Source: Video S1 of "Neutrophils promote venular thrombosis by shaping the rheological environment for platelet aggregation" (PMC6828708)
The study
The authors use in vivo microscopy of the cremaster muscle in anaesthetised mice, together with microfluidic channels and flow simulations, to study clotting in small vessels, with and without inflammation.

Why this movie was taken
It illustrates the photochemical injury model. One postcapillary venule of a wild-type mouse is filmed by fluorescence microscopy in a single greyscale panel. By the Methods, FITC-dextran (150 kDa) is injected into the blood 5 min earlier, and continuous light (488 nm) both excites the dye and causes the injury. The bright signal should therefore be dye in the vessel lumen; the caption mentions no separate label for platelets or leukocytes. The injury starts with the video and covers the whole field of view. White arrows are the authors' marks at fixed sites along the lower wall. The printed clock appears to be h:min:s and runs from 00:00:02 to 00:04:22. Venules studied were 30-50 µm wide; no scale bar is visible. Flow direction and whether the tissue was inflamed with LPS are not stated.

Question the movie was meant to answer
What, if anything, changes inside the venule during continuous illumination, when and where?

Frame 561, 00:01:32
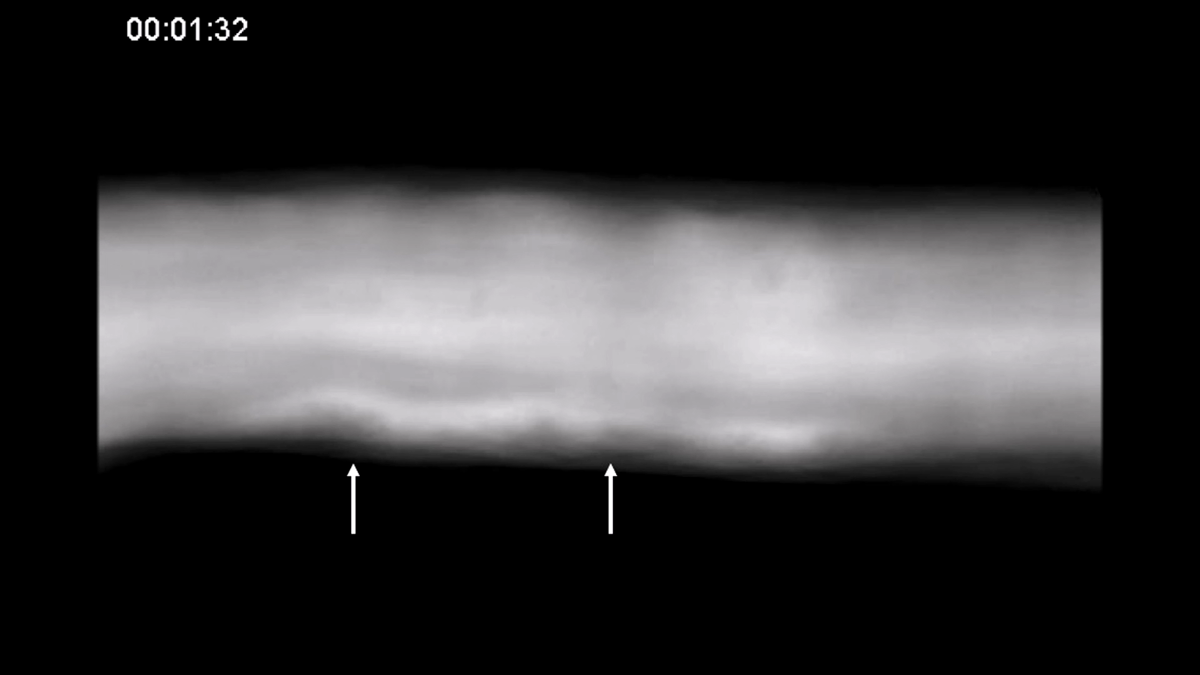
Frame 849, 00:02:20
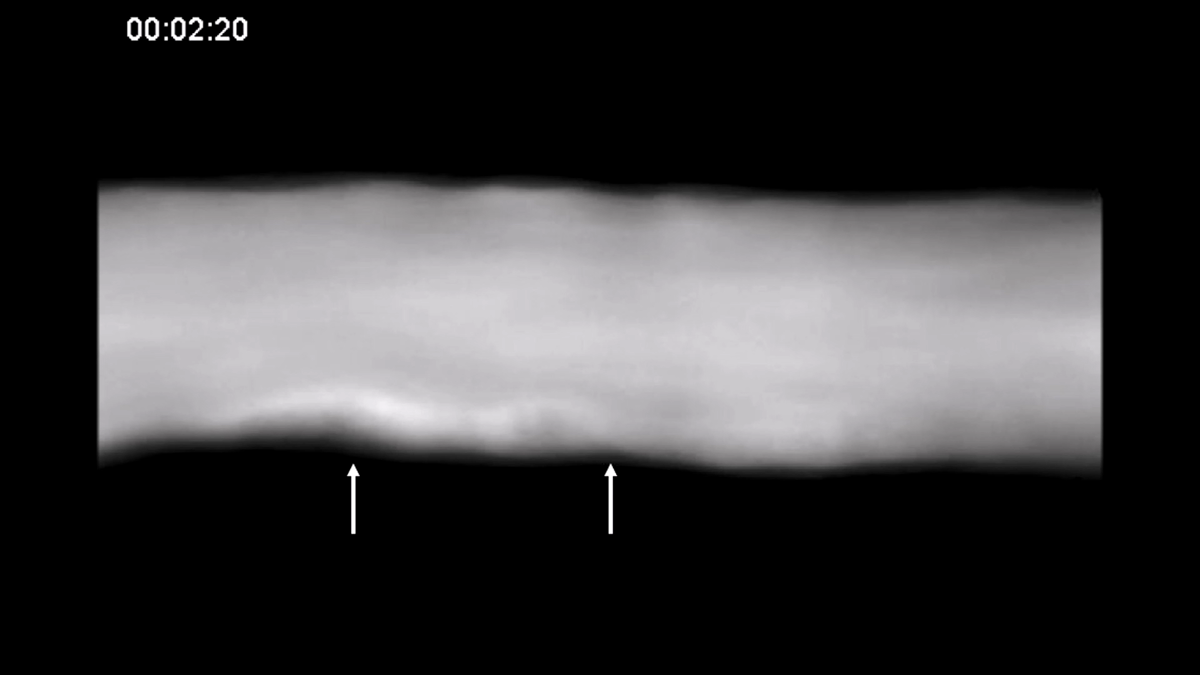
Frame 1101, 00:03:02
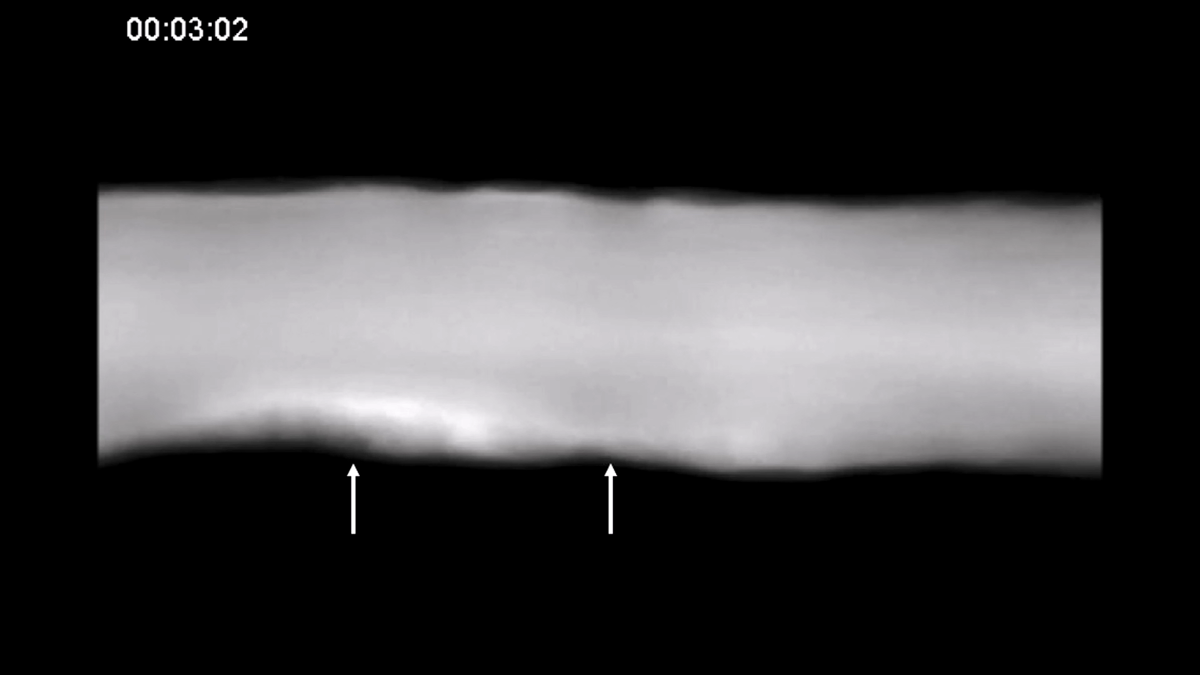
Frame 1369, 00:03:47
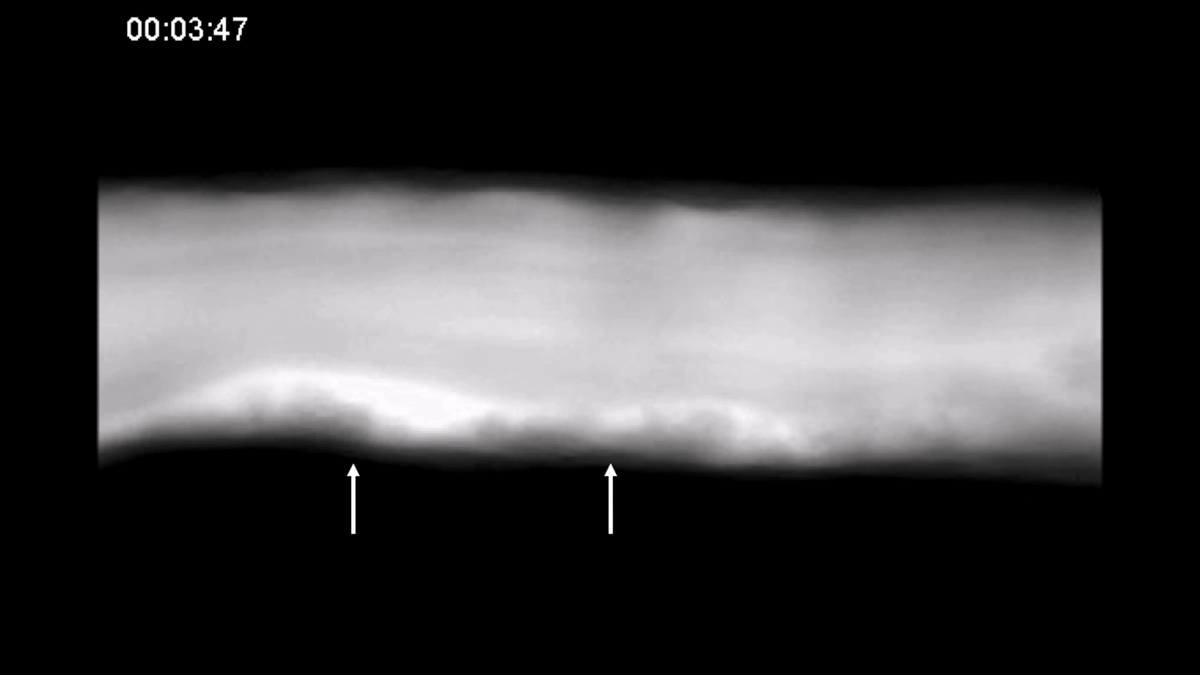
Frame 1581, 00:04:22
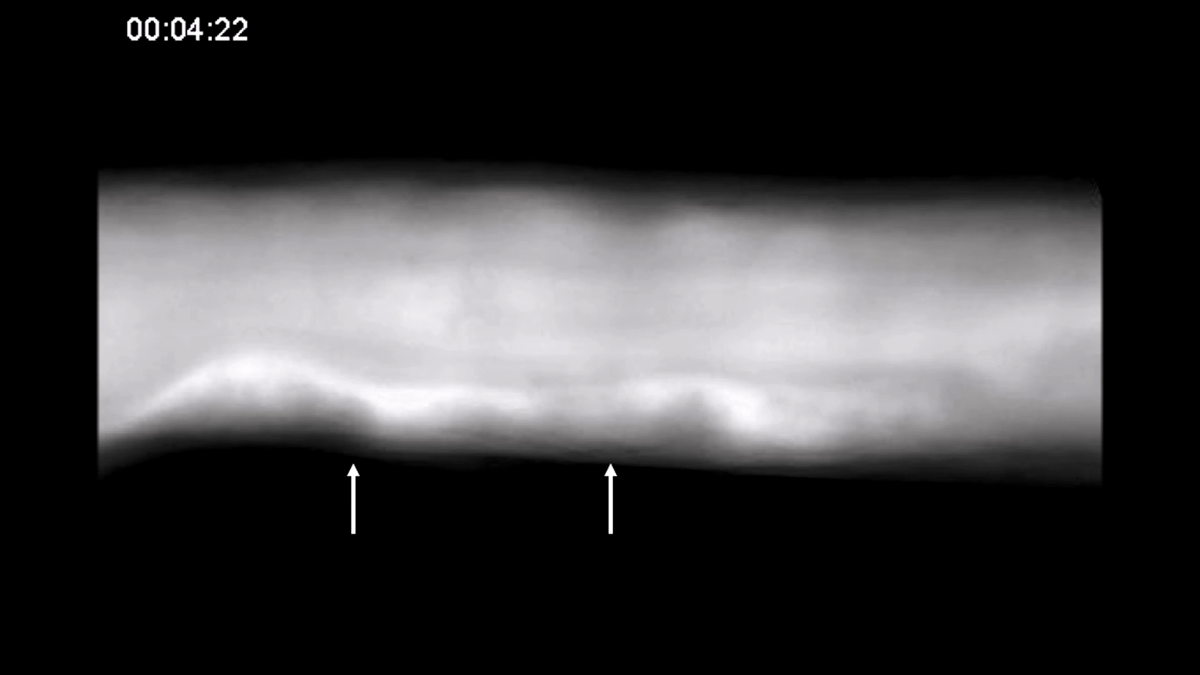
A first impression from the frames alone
Sheltered plasma brightens under continuous light instead of bleaching. Seen: the layer over the first mound becomes brighter than the open lumen, from clearly brighter by about 1:44 to nearly clipped by 3:47-4:22. The kymograph shows the same trend through repeated focus changes. Known: FITC bleaches under sustained 488 nm light, so a truly stagnant trapped pool should fade unless new dye replaces it. Inference: either the pocket keeps exchanging with flowing plasma while losing red cells that block light, or dextran is being concentrated or bound in a loose aggregate or fibrin mesh. A sealed stagnant pocket is the least likely reading. This bears on how far released agonists could accumulate there.

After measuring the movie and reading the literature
Bright plasma layer coats the growing clot
In one filmed vein, a rim of dyed plasma on a growing clot became brighter than the flowing blood; a lack of red cells in a thickening rim is the likeliest reason, but red cells were not labelled and this was not tested.

What would decide the cause could not be run: labelled red cells, a local bleach-and-recover test, unclipped raw images, flow inside the layer. My one independent geometry measure went the wrong way (rho -0.22 to -0.57 at three mound sites), apparently because it tracked blur, as the control did too (-0.49).

The observation holds in this one vessel. Dark, mottled mounds grow on the lower wall of the venule under continuous blue light, each with a bright coat of dyed plasma. The coat goes from 1.01 to 1.20 times the lumen, while the facing upper wall slips from 0.96 to 0.92. It rises at 4 of 4 mound sites and stays flat at the left control; the right control, however, rose to 1.12 and fell back. Sharpness does not predict the ratio at the first mound but does weakly at the second (-0.31). A thin coat is present by 0:58.

Clipping limits the late record: it begins in the trough at frame 649, and the trough ratio later falls to 1.14 against a rising lumen. The black level is zero, so grey levels are not concentrations.

Does the plasma gain dye with time? The evidence is divided. At matched thickness, with clipped frames removed, the time trend vanishes at 2 of 4 sites (0.04 each) and persists at 2 of 4 (0.30, 0.49). Thickness matters more at all four (0.66-0.90), but it comes from the same profile as the peak. In Video S4 bright pools recur beside aggregates (1 of 1), about 1.5 times the lumen in the first 10 s, without a rise (0 of 1). Since S4 already has aggregates at 0:01, an earlier build-up could be missed.

I put red-cell exclusion in a thickening layer at about 65%, as inference: plasma without cells carries more dye per volume and less haemoglobin. Dextran retention is about 12-15%. The reader's bleaching argument does not separate exchange from stagnation, because the light dose is unknown.

The source paper shows the bright rim in Figure 1B, unlabelled; the passages I read do not discuss it, and the supplement gives dye brightness only before injury. Figures 2, 3, 5 and 6 were not opened. The nearest paper opened, a simulation, already describes an enlarged cell-depleted layer where aggregates start. What remains is a dye image consistent with that in one venule: real, probably ordinary, cause untested.

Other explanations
1. Dextran held or concentrated in a loose shell or fibrin mesh, or taken up by platelets: about 15%. For: time trend left at 2 of 4 sites (0.49, 0.30); platelets took up 70 kDa FITC-dextran after 15 min in vitro (PMC11307048). Against: mound bodies are dark; no trend in S4. Neither test is decisive.

2. Display, gain or focus as the sole cause: about 8%. For: clipping, black level 0, lumen up 10%, sharpness link at the second mound, right control also varying. Against: local effect, opposite wall falls, no sharpness link at the first mound.

3. Photochemical brightening, such as bleaching that relieves self-quenching: about 7%. Not tested; S4 being bright in its first 10 s argues against a slow process, if its clock does start with the light.

4. Other, including dye-bright cells or wall: about 5%.

Blur of a thin layer of constant brightness is a likely contributor to the leading account, not a separate rival. Sealed versus exchanging plasma is undecided: the bleaching rate is unknown, so not fading in 4 min does not show exchange.

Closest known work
All by passages only.

Nearest opened: PMC6833312. Simulations show an enlarged cell-depleted layer where platelet aggregates start. Same: red-cell-poor layer at aggregation sites. Differs: high-shear simulation, no dye. What is left as new is only a dye image consistent with such a layer on a growing venular mound, in one vessel.

PMC3806794: red-cell lift around growing aggregates in microchannels. Differs: in vitro stenosis, no plasma-dye cap.

PMC3788741: flow slows at both edges of an arteriolar thrombus. Differs: no plasma dye.

PMC3681659: protein transport through a fibrin cap; cites Stalker 2013 for limited entry of dextran and albumin into the thrombus core. Stalker (PMC3591806) could not be opened.

PMC2788699: same light/dye 150 kDa FITC-dextran venule model, onset and cessation only in the passages read.

PMC11307048: platelet uptake of 70 kDa FITC-dextran in vitro.

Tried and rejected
Gain or focus as sole cause: unlikely at the first mound, less secure at the second (rho -0.31) and given the right control. Dark-band thickness as mound height: came out negative at all 3 mound sites and at the control; treated as a failed measure. Trough rise after about 1:50: not measurable because of clipping. S2 and S5 as controls: wrong channel. Exchange inside the layer: not attempted, because images change about once a second. Ten searches found no report of a brightening dextran cap; they cover open titles and abstracts only.

